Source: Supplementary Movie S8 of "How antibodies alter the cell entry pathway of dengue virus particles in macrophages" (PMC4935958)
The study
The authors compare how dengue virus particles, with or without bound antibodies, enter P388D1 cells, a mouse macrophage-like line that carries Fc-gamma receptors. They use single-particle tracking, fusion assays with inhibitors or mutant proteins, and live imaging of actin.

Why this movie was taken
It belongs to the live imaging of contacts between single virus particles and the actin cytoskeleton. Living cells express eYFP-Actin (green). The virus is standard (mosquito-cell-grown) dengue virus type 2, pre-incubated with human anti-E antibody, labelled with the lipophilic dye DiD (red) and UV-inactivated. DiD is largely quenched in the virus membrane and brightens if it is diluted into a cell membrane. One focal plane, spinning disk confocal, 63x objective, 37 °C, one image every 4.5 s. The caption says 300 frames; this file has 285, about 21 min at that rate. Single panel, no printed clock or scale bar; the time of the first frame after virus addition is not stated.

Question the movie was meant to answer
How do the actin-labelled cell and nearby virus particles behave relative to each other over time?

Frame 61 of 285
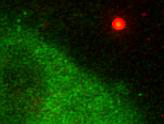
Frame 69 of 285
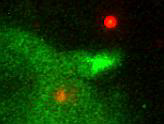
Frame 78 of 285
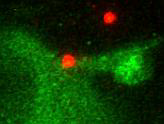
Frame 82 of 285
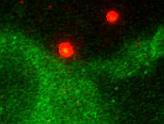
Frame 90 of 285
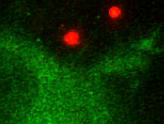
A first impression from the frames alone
The second particle sets off outward as the first dense ruffle fires. Seen: a diffuse DiD patch lingers over the nuclear region, then between about frames 65 and 69 it sharpens and starts a steady run outward. It crosses the base of the ruffle and ends beyond the margin, while the outer particle barely moves. The dense actin begins well away from it, so the particle did not locally nucleate that ruffle. Established: bound cargo usually rides inward with retrograde actin flow, so the direction is unusual. Inference: membrane flow into the ruffle could sweep a dorsal-surface particle outward, or a vesicle or cell fragment was expelled. A particle floating above the cell and settling is the plain alternative.

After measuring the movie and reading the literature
Virus clump emerges outward as a ruffle begins
In one event in one cell, a bright dye-labelled dengue particle first seen blurred over a macrophage came into focus and moved past the cell edge in about two minutes, starting when a large ruffle appeared nearby; two other ruffle onsets while it was tracked gave no such run, and the cause was not tested.

Limits first. This is one event, in one cell, in one movie. Whether the particle was inside or outside the cell cannot be tested from one plane, and the ruffle-coupling test that could be run gave 1 of 3.

Seen: a second DiD-positive body, larger in the image than the outer particle, is first a blur over the lower-left, nuclear side of the macrophage, then becomes sharp and ends outside the cell. From frame 65 to 90 it covers 67 px net in 112 s while the outer particle moves 11 px. The cell body is stable to within 2 px, so this is not stage drift.

Two details change the first reader's account. The body did not simply wait for the ruffle: it entered at frame 44 and was displaced 30 px, mainly rightward, by frame 54, with the ruffle index at baseline. It then faded nearly to background, so its identity across frames 54-60 is likely but unproven, and it brightened again from frames 61-63, before the first ruffle frame, 66. Such waxing and waning is what axial movement gives. The upper margin also retreated about 12 rows as it emerged.

The timing match is genuine: the fast stretch starts at 64-66, and actin rises steeply at 66-69, 38-59 px away. So the particle did not visibly nucleate this ruffle in this plane. That the ruffle moved it is untested. Of three onsets while it was tracked, six-frame displacements were 25, 9 and 2 px (median 4), though it was outside the cell by the third; 14% of frames lie near an onset by chance. After frame 72 it heads up while the ruffle extends right.

I infer a surface-hugging clump following the sloping flank into focus (about 60%). Large bright DiD bodies occur in the paper's own preparations. Against this, it is already sharp 24-30 px inside the visible margin, which keeps internal cargo possible (about 15%). No actin hole or coat could be shown.

No repeat was found in the 2 usable movies, S6 and S7. Two flagged exits were a mask change and a capture. The tracker catches the known event only from frame 76, so this negative is weak.

The source paper uses S8 for failed capture; I found no mention of this body in the text, figures or supplements opened. Seldom-seen outward virus movement is recorded for HPV. The motion is real; as evidence of ruffle-driven export it is one coincidence.

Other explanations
1. Free particle settling from the medium, about 15%. For: blur then focus; extracellular particles wander in S6. Against: directional and faster than the outer particle; sharp while still inside the visible margin.

2. Internal cargo expelled, about 15%. For: in focus well inside the margin at frames 71-72. Against: no clear actin hole or coat, but red signal and compression leave marks in the green channel, so this test is weak. Inside or outside was not testable.

3. Surface membrane or cytoplasm drawn by the forming ruffle, about 10%. For: the run starts at frames 64-66, the ruffle at 66, and the first part heads right toward it. Against: 1 of 3 onsets gave a run, and at onset 176 the particle was already outside, so that one is not a like-for-like test; after frame 72 it heads up while the ruffle extends right; brightening precedes the ruffle.

4. Stage or focus jump, largely excluded: registration shift under 2 px; outer particle's flank width 1.9-2.8 px at frames 64-90. Its halo and core do shrink slowly over the same period (core 142 to 113 px, frames 65-89), so a slow small focus change is not ruled out.

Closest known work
Nearest opened: PMC2518865 (passages). HPV-16 rides actin protrusions inward; outward moves were seldom seen and ascribed to filopodial outgrowth under myosin II inhibition. Same: rare outward motion of a cell-associated virus. Differs: virus, cell, drug, filopodia, no dense ruffle. Left as new: one outward exit of an antibody-dengue particle from over a macrophage body, near a ruffle onset in time.

PMC2592694 (opened, passages): DiD-dengue moves diffusively on the cell surface before clathrin capture. Same label and virus; no antibody or macrophage, no outward run.

PMC2920849 (opened, passages): macrophages expel Cryptococcus, and actin flashes go with less expulsion. Same: cargo leaving a macrophage. Differs: yeast, shown to be internal.

PMC5299216 (abstract only): bead on a lamellipodium moves rearward; opposite direction.

PMC4935958 (opened): the source; inward capture only.

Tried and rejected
Duplicate or splice check: negative. Stage drift: under 2 px. A fixed actin threshold failed because early frames are brighter; replaced by a local peak and a relative index. The index reports the first ruffle at 68, two frames later than the eye and local peak. Single-Gaussian tracking failed at frames 55-60. Green hole or coat: inconclusive. Tracker checked on the main movie: it flags the exit, but only from frame 76 after a broken link, so it misses blurred starts and its negatives are weak. Two apparent exits elsewhere: S6 frames 80-81 (15 px) is a mask change, as the particle stays put between two touching cells; S7 frames 8-10 (20 px) is the particle being captured by a protrusion that leaves and rejoins the cell mask. The short S6 track at frames 137-146 (-8 to +3 px) did not pass the second criterion. Literature searches found no match.

